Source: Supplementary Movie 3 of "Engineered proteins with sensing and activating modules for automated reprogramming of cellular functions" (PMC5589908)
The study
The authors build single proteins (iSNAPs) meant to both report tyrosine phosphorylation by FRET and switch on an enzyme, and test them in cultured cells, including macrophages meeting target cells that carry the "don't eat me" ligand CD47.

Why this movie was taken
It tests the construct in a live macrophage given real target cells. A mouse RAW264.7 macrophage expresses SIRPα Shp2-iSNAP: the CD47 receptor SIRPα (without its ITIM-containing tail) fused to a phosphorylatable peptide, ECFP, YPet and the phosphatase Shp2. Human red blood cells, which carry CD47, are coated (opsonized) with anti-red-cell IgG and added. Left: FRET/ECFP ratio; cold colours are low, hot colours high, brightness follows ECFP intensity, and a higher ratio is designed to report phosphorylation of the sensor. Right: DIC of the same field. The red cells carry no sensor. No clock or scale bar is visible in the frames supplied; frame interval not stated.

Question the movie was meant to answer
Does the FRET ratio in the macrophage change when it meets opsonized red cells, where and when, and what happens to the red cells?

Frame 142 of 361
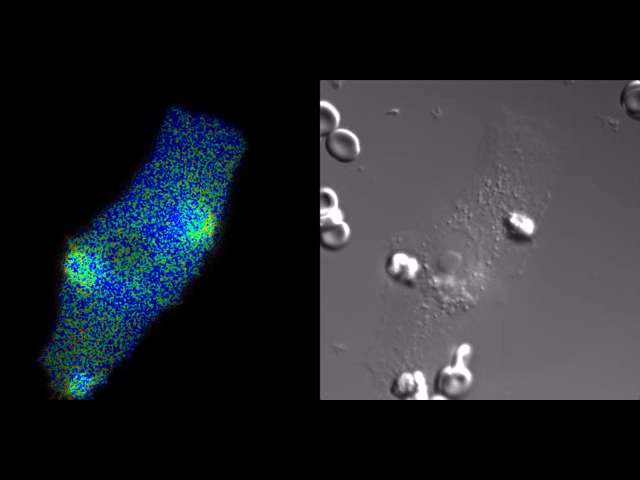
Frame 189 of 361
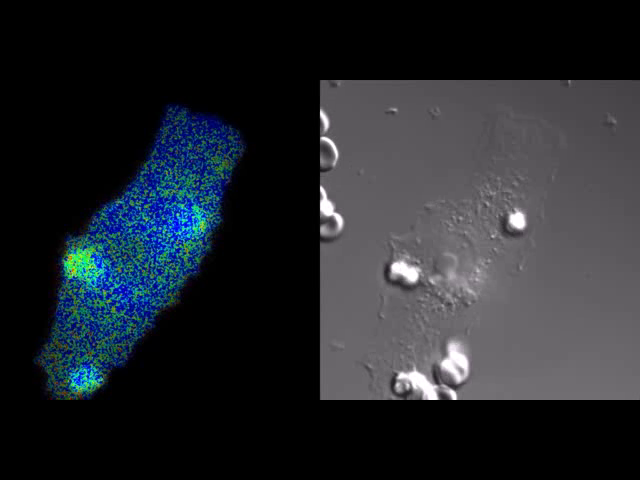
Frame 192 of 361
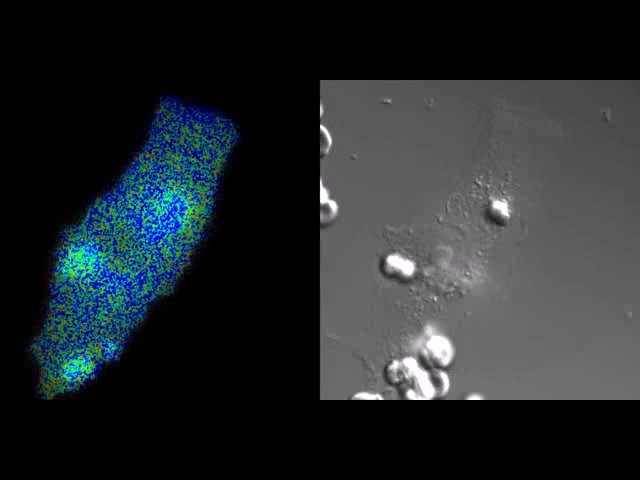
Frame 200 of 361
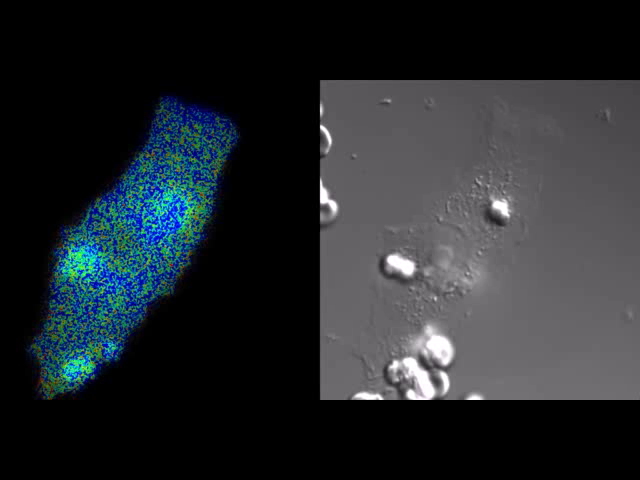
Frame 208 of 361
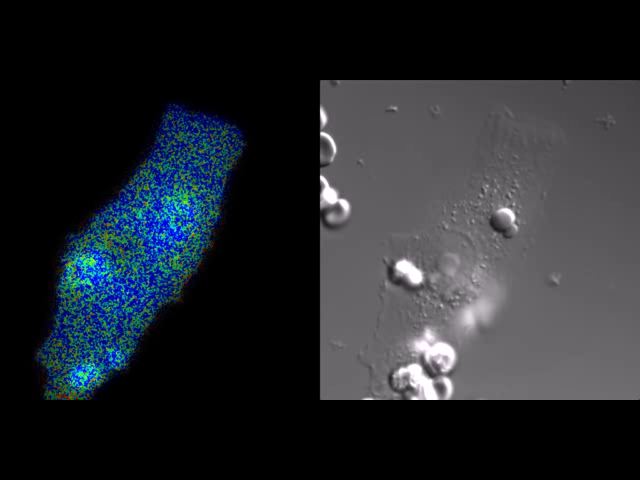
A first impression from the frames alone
Mirror-image signalling polarity: high FRET ratio on the outer side of each prey, ECFP-bright but low ratio on the nucleus-facing side. Seen: at the opposite-side contact (about 142-186) and at the contact nearer the nucleus (about 186, 212-222, 299-332), the highest ratio lies toward the cell's free margin, while ECFP-bright, low-ratio material lies inward. The outer sides point in opposite directions at the two contacts, so a simple shift between the ECFP and FRET channels should not produce both patterns. The notes discuss polarity only around one prey. Inference: Src-family kinase activity may be concentrated where the cup advances, while dephosphorylation dominates inward, perhaps through ER-anchored PTP1B or fresh unphosphorylated sensor delivered from internal stores. The pattern comes and goes (weaker at 155-165, 342 and 352), and thinner margins or prey overlap could contribute.

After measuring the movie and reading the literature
Mirrored sensor pattern resembles ordinary cell-margin geometry
At both red-cell contacts the sensor ratio does sit further out than the sensor brightness, but places on the same cell's edge without prey show the same offset, so this is no evidence of polarised signalling around the prey.

A macrophage with a SIRPα phosphorylation sensor meets red cells on its two long margins. The first reader saw high ratio on the outer side of each prey, ECFP-bright low-ratio material inward, and inferred a kinase-rich outer and phosphatase-rich inner side.

The decisive experiments (raw channels, registration beads, 3D, a dead sensor with red cells, PTP1B inhibition) cannot be run here, so no mechanism is tested. The available sham test went against the claim.

The pattern itself is present. In frames 122-182 the ratio centroid lies about 10 px outward of the ECFP centroid at the left contact and about 11-12 px at the right, in 7 of 7 acquisitions each. That is 2 of 2 side contacts in one cell. It does not last at the right: outer minus inner falls to 0.00-0.02 after frame 192, while the left stays near 0.10, positive in 16 of 16. I first reported no outer bias at the right; that came from misaligned DIC and ratio panels and is withdrawn.

But edges without prey look alike. Sham sites at the same distance from the margin give offsets of 7-10 px in the same frames and 13-18 px before prey arrived, and none of 14 contact values exceeds the pre-prey mean plus two standard deviations. The cell is thick and ECFP-bright inward, and its edges were slightly hotter before contact. Opposite margins mirror each other for that reason alone.

Some results point the other way. Contact offsets are larger than a simulated symmetric hot spot gives in 27 of 28 comparisons. In the same frames, sham sites have almost no outer excess of ratio, while contacts have 0.06-0.11. The left bias is persistent. So a modest real bias is possible, chiefly at the left.

Optics is also not closed. A 0.5-1% difference in magnification would make both mirror halves at the observed size, though it should heat the non-contact rims too, and they were not hot.

Other movies give no support for a general rule: beads show no outer excess in ratio, with a 0.9 px outward centroid, and Toledo contacts have mixed signs. The tail contact cannot decide, because the tail was hot beforehand.

The paper reports the local FRET rise and shows this cell in Fig. 2f without discussing polarity. Fig. 4d shows a hot rim around a macrophage before any red cells were added, with a different sensor. I rate the pattern as mostly margin geometry, about 70% likely, and the molecular reading as unsupported.

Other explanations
(1) True outer-side phosphorylation bias at a contact (kinase-rich cup edge), about 12%. For: local excess over same-frame shams; L persistence. Against: 0/14 above pre-prey spread, no bead bias in q, R fades. The cup edge is not visible.
(2) Inward dephosphorylation by PTP1B, or fresh unphosphorylated sensor, about 4%. Untested; ER-bound PTP1B acts at contacts in other cells.
(3) Optical, about 10%. The first reader is right that one shift cannot give both sides, but magnification can: 0.5-1% simulated magnification gives out-in 0.066-0.131 at L and 0.040-0.080 at R, the observed size. Against: it should also heat non-contact rims by 0.03-0.07, and they were -0.04 and -0.004. Simulated 2 px blur has the wrong sign; a small background error gives 0.025-0.038.
(4) Display: noisy hue floored at blue, and 15-27% of contact pixels at or above 0.9 brightness in 132-162, compress ECFP differences. Contributory.
(5) Prey overlap or haemoglobin absorption, about 4%, not measurable. FF mutant at beads is bright but blue, against a geometric ratio rise at beads.

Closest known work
Nearest: PMC5589908 (opened), same cell and same local FRET rise; no inner-outer measurement. What is left as new is only an unproven outward bias, clearest at one contact of one cell. PMC4729869 (opened, passages): review of kinase/phosphatase segregation at phagocytic cups and zipper-like advance; not SIRPα, not outer versus inner side. PMC3360045 (opened, passages): ER-bound PTP1B at cell-cell contacts; no phagocytosis. PMC7948798 (search result only, not opened): 3D imaging of RBC cups.

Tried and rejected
My own first verdict (pattern at L only) was rejected after the alignment check. The fiducial is imperfect: its DIC outline varied and may include a satellite lobe, so both 4 and 7.7 px are reported. First peak search used clipped boxes; a bead script failed and was rerun; a first tail test failed on array size and was rerun. Simple shift, blur and background error do not reproduce the data by themselves. Searches found no report of this polarity; they cover titles and abstracts only.

